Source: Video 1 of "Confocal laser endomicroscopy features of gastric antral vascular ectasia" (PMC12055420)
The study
A short clinical video report on gastric antral vascular ectasia (GAVE, "watermelon stomach"), a rare cause of gastrointestinal bleeding that affects the mucosa of the human gastric antrum. The authors examine it with confocal laser endomicroscopy (CLE), which images the mucosa microscopically in real time during endoscopy, without a biopsy.

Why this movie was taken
It is the only video of the report and presents the CLE examination of GAVE. It is an edited presentation, not one continuous recording: it opens with a journal title card and ends with a text slide, so slides and stills may be mixed with the live footage. The paper compares CLE with stained histology from a virtual pathology collection; whether those images appear in the video is not stated. The stated CLE magnification is 1100×. The contrast agent, patient details, frame interval and scale bar are not given, and playback time should not be read as biological time.

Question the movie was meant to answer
What does the antral mucosa in GAVE look like under CLE, and how does it compare with what is seen in histology?

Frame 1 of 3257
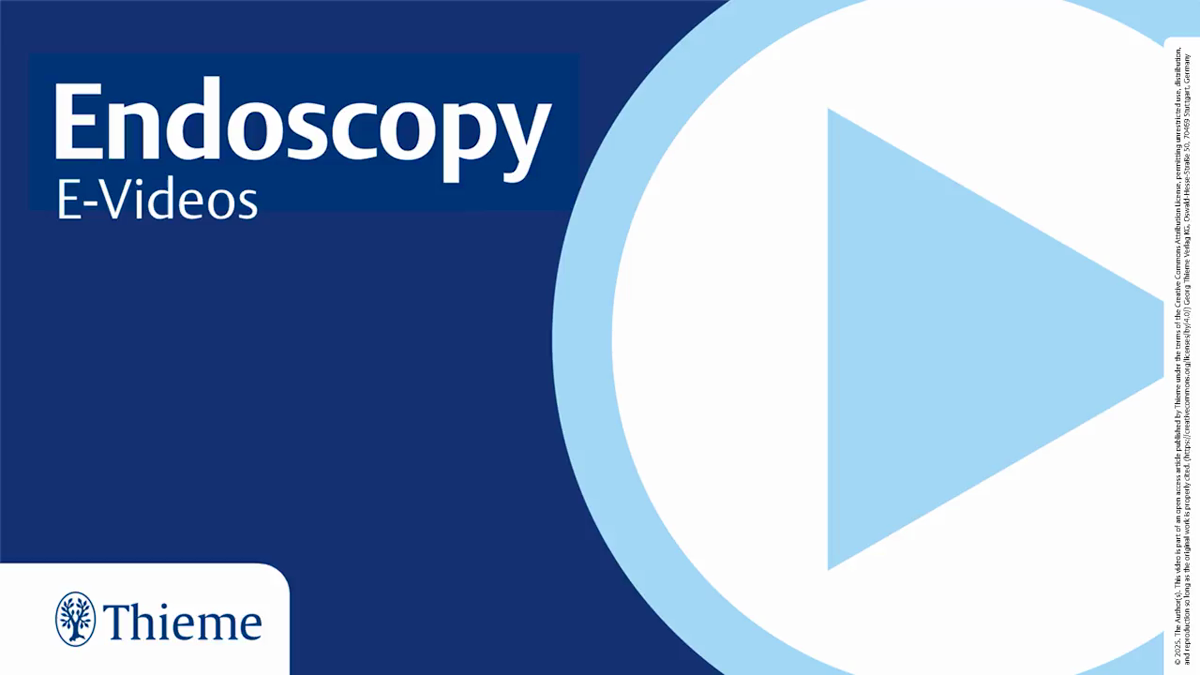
The antral mucosa is the lining of the stomach's outlet. Mucus-secreting columnar cells cover its surface and dip into pits (foveolae), which lead down to coiled glands whose mucous cells, along with gastrin-secreting G cells, serve protection and acid control. Between the pits, the lamina propria carries a fine capillary network just beneath the epithelium, feeding the surface cells and clearing acid that leaks back.

In GAVE, histology from other work shows these superficial capillaries widened, often plugged with fibrin thrombi, within a lamina propria that gains smooth muscle fibres and hyaline material while the foveolar epithelium proliferates. The cause is unsettled; repeated mechanical stress from antral peristalsis and prolapse, or vasodilating mediators, probably contribute. Thin-walled vessels so near the lumen would bleed easily, which explains the chronic anaemia typical of patients.

CLE will test whether this vascular and glandular remodelling can be recognised in living tissue. If fluorescein is the agent, as is usual, plasma and leaky stroma should fluoresce while red cells appear as dark, unstained bodies.

No mucosa is in view yet: this frame is only the journal's title card, so the state of the vessels, pits and blood flow cannot be judged.

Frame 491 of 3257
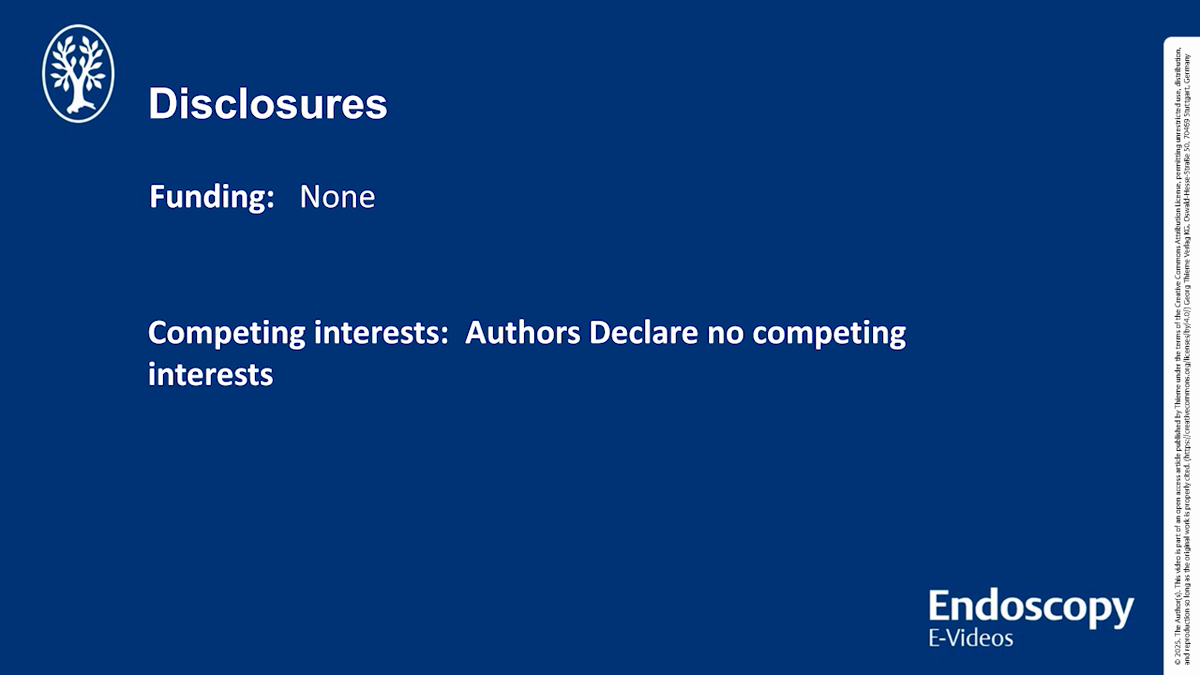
The antral mucosa has still not come into view: the presentation has moved only through its title and authors to a disclosures slide, so nothing yet bears on the capillaries, pits or stroma, and the expectations set out earlier are neither supported nor weakened.

When tissue does appear, the most telling evidence will be the calibre of the capillaries between the pits, and whether red cells stream through them or stand still. Widened vessels with moving cells would mean ectasia with preserved flow, whereas stationary, filled lumens would fit stasis or the fibrin thrombi known from histology, although a fixed still image could not separate these. Fibromuscular change in the deeper lamina propria will probably be harder to judge, because in other work CLE reaches only the superficial mucosa.

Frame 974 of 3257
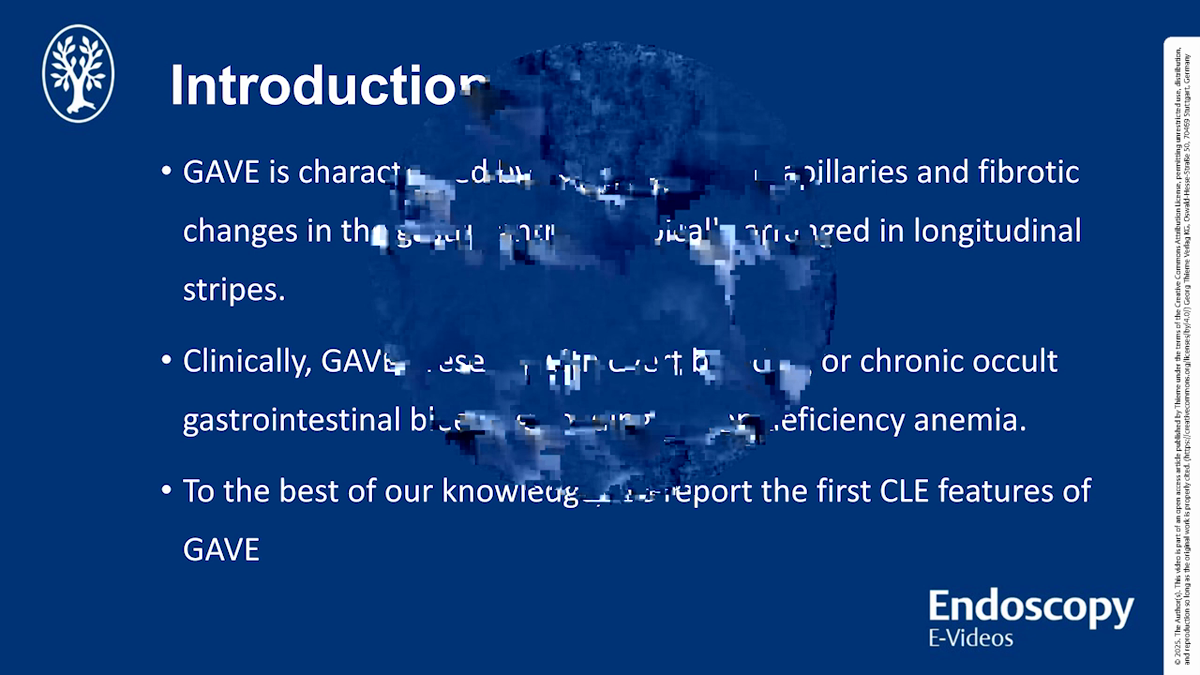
The antral mucosa flickers into view once, late in this stretch, before the introduction slide returns and a decoding fault breaks up the picture. The glimpse shows a round CLE field with one bright, speckled wedge and a smaller bright patch at the opposite edge, set in dim tissue. Dye has therefore collected in one compartment and left another nearly empty, but the view is too brief to say which is stroma, vessel or lumen. The blocky light and dark patches that follow are the fault, not capillaries or red cells.

The authors' text describes the disease as ectatic mucosal capillaries with fibrotic change, typically in longitudinal stripes. In other work these stripes follow antral folds that converge on the pylorus. That pattern would suit repeated peristaltic traction on the fold crests, although it does not prove that cause.

The text also links overt or occult bleeding to iron deficiency. Each millilitre of blood carries roughly half a milligram of iron, whereas the gut normally absorbs only one to two milligrams a day, so even a slow ooze from superficial vessels can drain iron stores and limit haemoglobin synthesis in the marrow.

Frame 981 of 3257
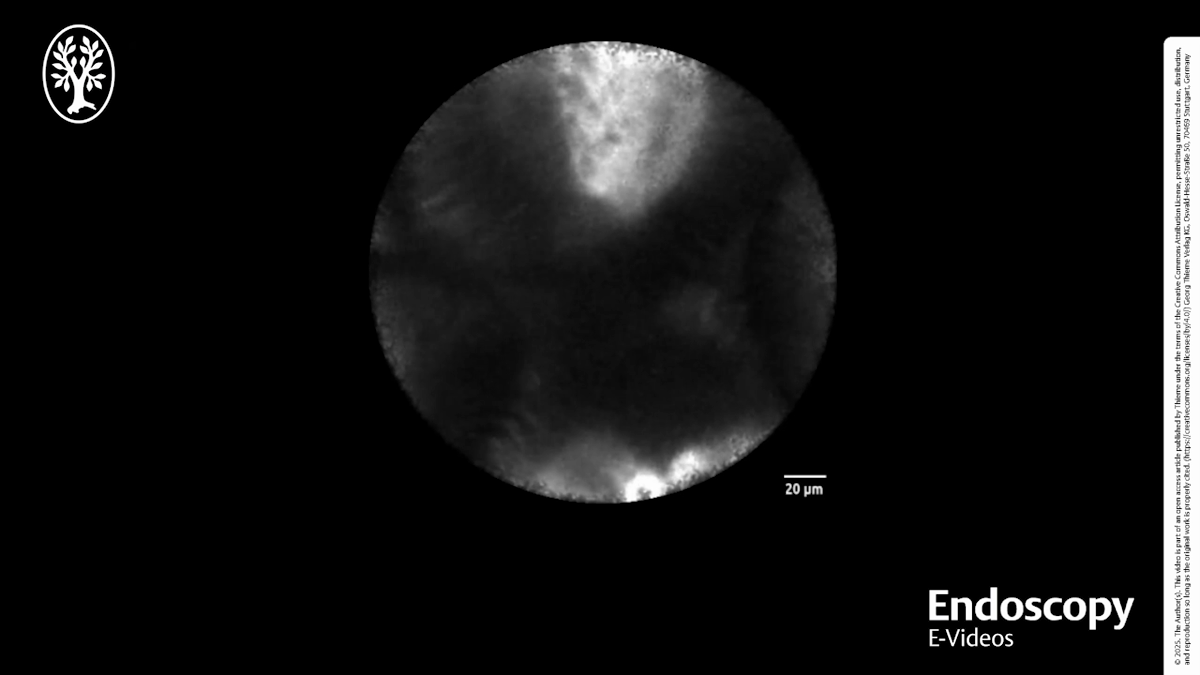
The antral mucosa is now in view by CLE, as a small patch of living tissue about 220 µm across by the on-screen scale bar, where contrast agent has built up strongly in one compartment and left its surroundings dark. If the agent is intravenous fluorescein, the bright wedge, roughly 60 µm wide, is most likely lamina propria between pits, where dye has leaked from capillaries into the stroma. A widened, plasma-filled vessel is the alternative, but no continuous wall or lumen can be traced.

Dark specks inside the wedge, some about 6 µm across, are the right size for red cells, though stromal cells that exclude dye would look similar. The dim surroundings probably represent epithelium and mucus that take up little dye, or tissue out of the focal plane. Faint parallel streaks there could be columnar cells seen side-on. The wedge barely changes over these few frames, so flow and ectasia remain undecided.

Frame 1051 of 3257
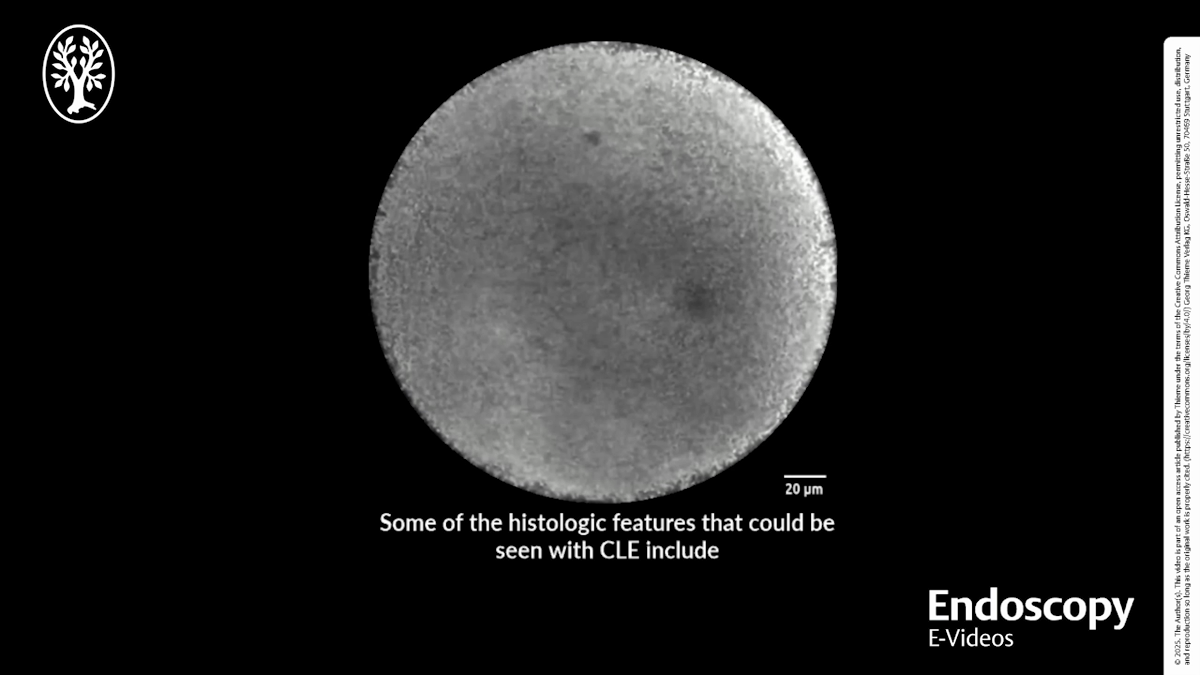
The lamina propria now reads more clearly as stromal cores wrapped in epithelium, because a second patch shows a bright, mottled tongue about 90 µm wide inside a dark rim with fine streaks radiating from it. Those streaks fit tall columnar foveolar cells standing on the core. Their dimness suggests that intact epithelium holds back a dye such as fluorescein, while leaky capillaries let it into the stroma. This strengthens the earlier reading of the wedge as stroma.

In the next view the cores are smaller, and a dark cleft between them is probably a pit or groove where two epithelial sheets face each other. One core holds a bright curl about 45 µm across, perhaps a capillary loop near the tip, though stroma folded around unstained cells could look the same. Neither dilation nor flow can be established.

The later streaks come from the probe sliding over tissue, and the final near-uniform glow, probably dye in fluid or mucus after lost contact, shows no mucosal structure.

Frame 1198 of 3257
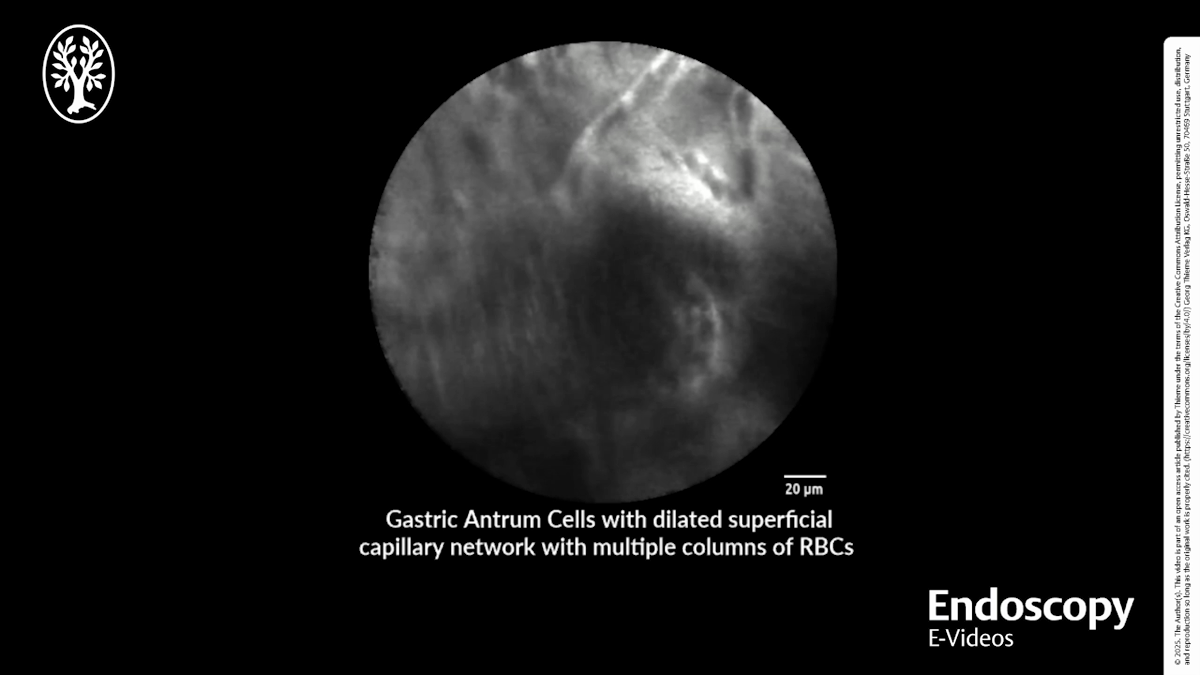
Capillaries are now the best candidates inside the stromal cores, which makes the curl noted earlier more likely to be a vessel than folded stroma. At one site held in view for most of this stretch, several cores contain dark interiors with bright rims: one elongated profile about 80 µm long, and small round holes roughly 10 µm across, one pair lying within a single core. These would fit loops cut lengthwise and crosswise, with packed red cells excluding dye while plasma and leaky stroma outline them. The authors' caption names dilated superficial capillaries with columns of red cells.

A broad core then gives a stronger case: a continuous dark band about 10–12 µm wide bends through it as an open loop some 70 µm across and swells to about 17 µm at one turn, as a tortuous, unevenly widened capillary would. A pit lumen is unlikely, because pits appear differently here: wherever several dark epithelial sheets meet, a brilliant, sharp-edged pool fills the gap, probably dyed fluid or mucus in the foveolar lumen.

The profiles keep their form while tissue and probe drift, and no separate cells can be followed inside them, so flow cannot be judged. The last view is blurred broader stroma, where a narrow dark channel between bright lines could be another vessel.

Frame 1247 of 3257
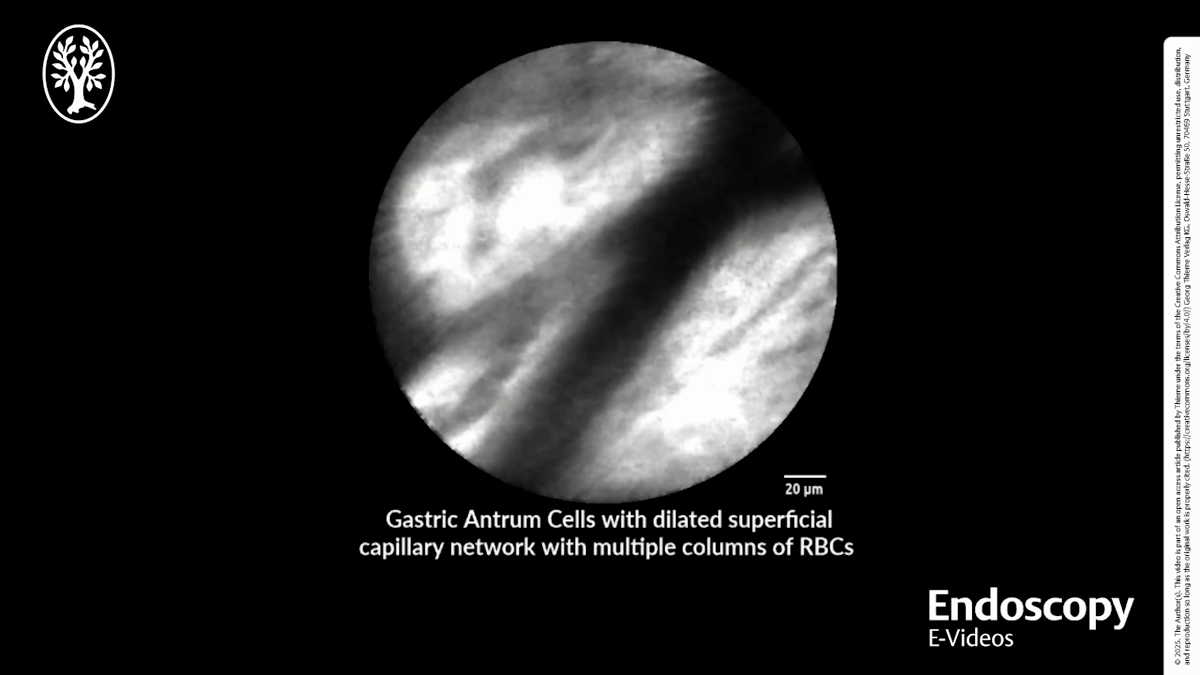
The lamina propria comes back as two strongly dye-filled stromal masses separated by a dark cleft about 30–50 µm wide. This again suggests leaky capillaries feeding dye into stroma that is bounded by less permeable epithelium. The cleft is probably a groove or pit between neighbouring folds, because a dimmer zone that could be epithelium flanks one side. A very wide vessel packed with red cells is possible, but no cells or wall can be seen inside it.

Narrower dark streaks, roughly 5–10 µm wide, run within both masses, mostly parallel to the cleft. They could be the captioned red-cell columns lying lengthwise in capillaries, though unstained stromal cells or smooth muscle fibres would look similar. At that width they do not in themselves demonstrate ectasia.

This is probably a new site: the probe slid, left a featureless film of dyed fluid or mucus, and then lost signal altogether. The brighter stroma therefore cannot be read as increasing leakage, and flow remains unresolved.

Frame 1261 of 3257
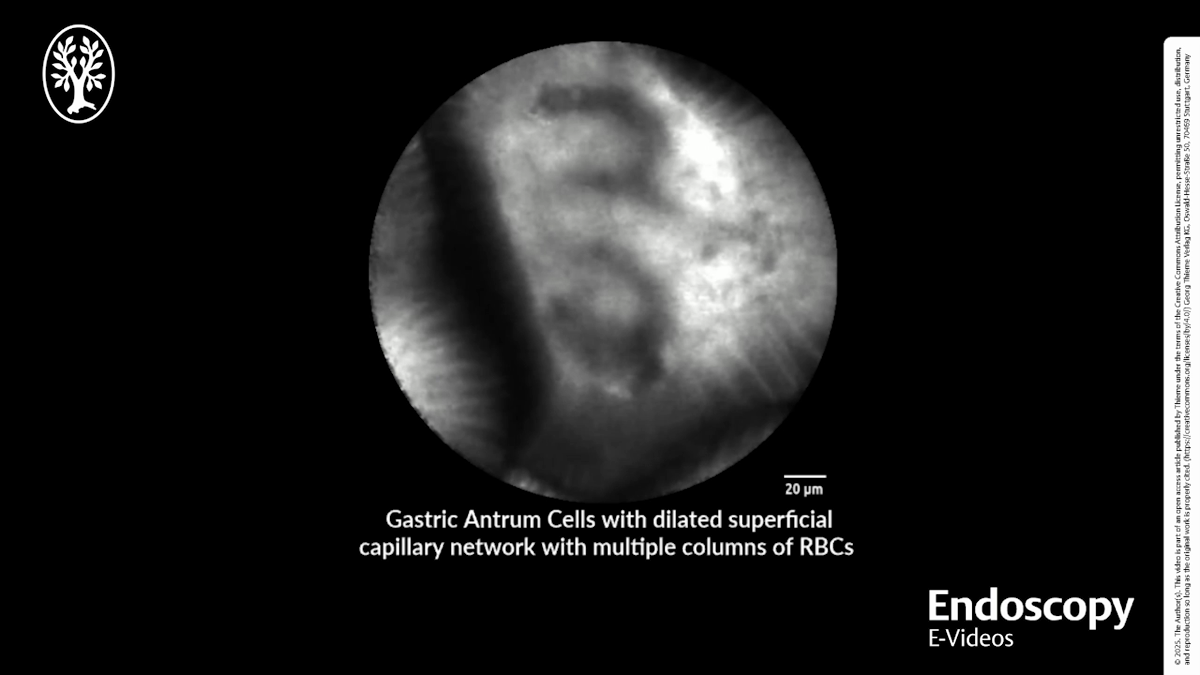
The superficial capillaries now give their best evidence of ectasia. One broad stromal core holds two curved dark bands, an arch and a nearly closed loop about 55 µm across, each band roughly 12–20 µm wide, beyond the usual capillary calibre. Packed red cells excluding dye would explain the darkness and the lumpy edges, and the curves suggest tortuous vessels looping through the core. A small pit cut obliquely could also form a ring, but the bands lack the radial striation expected of columnar cells.

That striation does appear where it should: fine streaks run from a neighbouring core toward the dark cleft, and others fringe the vessel-bearing core. Just before, several rounded cores bordered branching dark clefts. Together these favour the cleft as a groove between epithelium-covered folds and weaken the wide-vessel alternative.

The probe had moved between sites, then held still. The loops keep their form over the last two frames, too short a span to separate slow flow from stasis or thrombus.

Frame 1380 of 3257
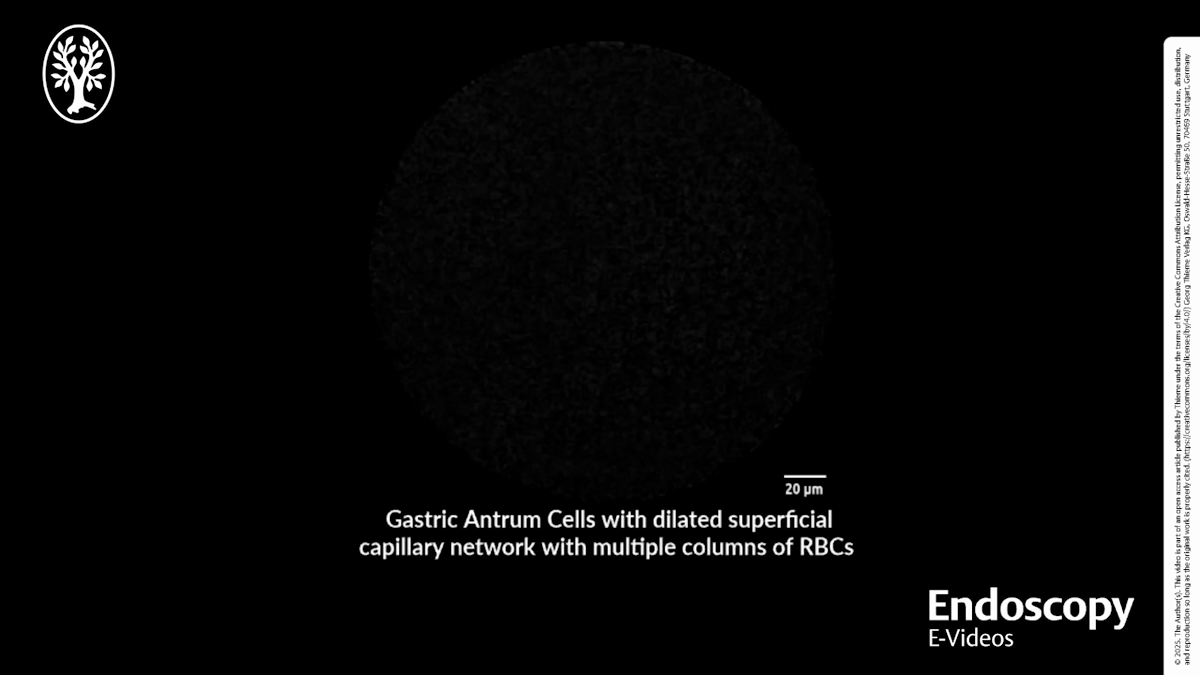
The foveolar epithelium now shows its architecture most clearly: dark grooves meet at corners and enclose a roughly triangular stromal core, more than 100 µm across, with columnar-cell striation along its edges. Linked grooves bordered by epithelium fit the branching pits of the antrum and further weaken the wide-vessel reading of the clefts.

Inside this core a dark, curved clump drifts along with the tissue and resolves into scattered spots of about 8–10 µm, probably because the optical plane shifts. They could be capillaries cut across, grouped red cells or unstained stromal cells. An adjacent core briefly holds a bright-rimmed profile about 60 µm long with clustered dark bodies, perhaps a widened capillary in which plasma outlines packed red cells. Ectasia therefore seems patchy, although a cut through a pit remains possible.

The lens-shaped stripes that follow are probably tissue distorted by fast sliding, not muscle fibres. Just before contact is lost, the lumen itself opens between two dark sheets, each about 40 µm thick: a smooth, dye-filled channel roughly 25 µm wide, with bright loops in the cores behind them. That shows directly that some clefts are paired epithelial sheets around fluid or mucus. The final blackout means lost signal, not stopped perfusion. Blood flow remains undecided.

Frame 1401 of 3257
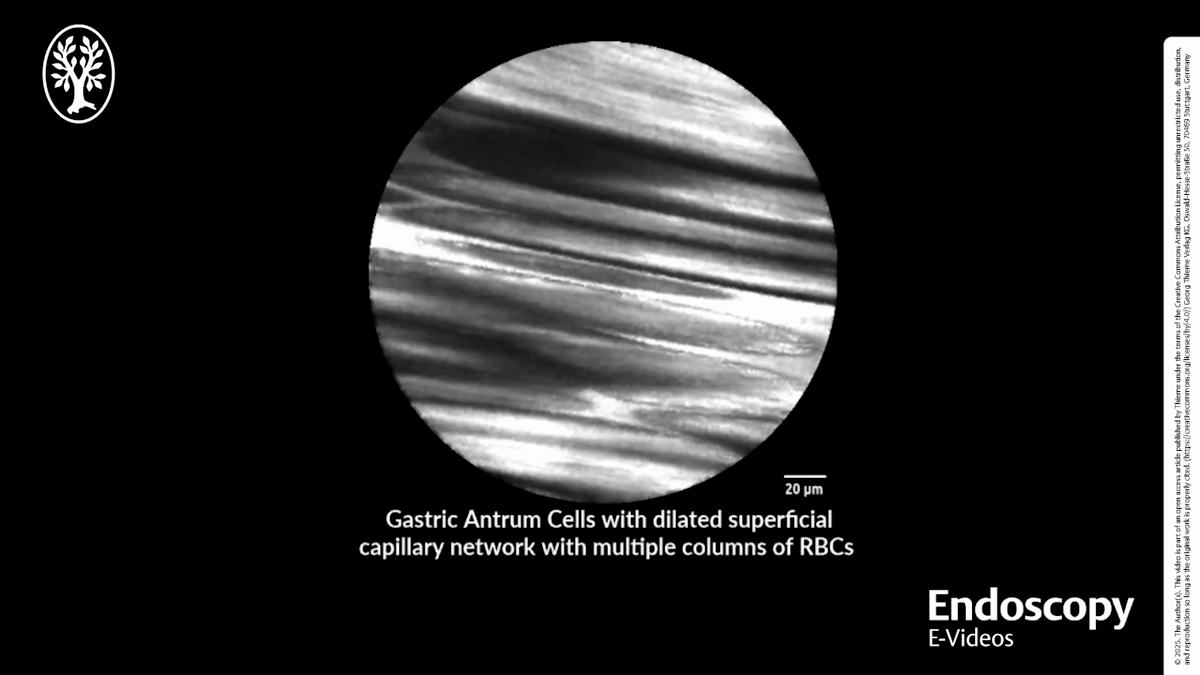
The mucosa regains contact with the probe still carrying strong dye contrast, which supports reading the blackout as lost signal rather than stopped perfusion. Dye-rich and dye-poor compartments return together after a stretch of structureless noise, so the stroma probably held its dye throughout, though this may be a new site.

The tissue is almost certainly sliding as it is scanned, because everything is drawn out in one direction. The bright bands are probably lamina propria, and the dark ones smeared epithelium, grooves or red-cell-filled vessels. One slender profile outlined by bright lines, over 100 µm long, could be a stretched capillary or pit, so neither its length nor its calibre can count as ectasia. The stripes are also far too small to be the watermelon folds, and need not be muscle fibres.

Probe handling, breathing or antral contraction could each cause the sliding. The last two views are essentially identical, probably a held image, so their stillness says nothing about stasis.

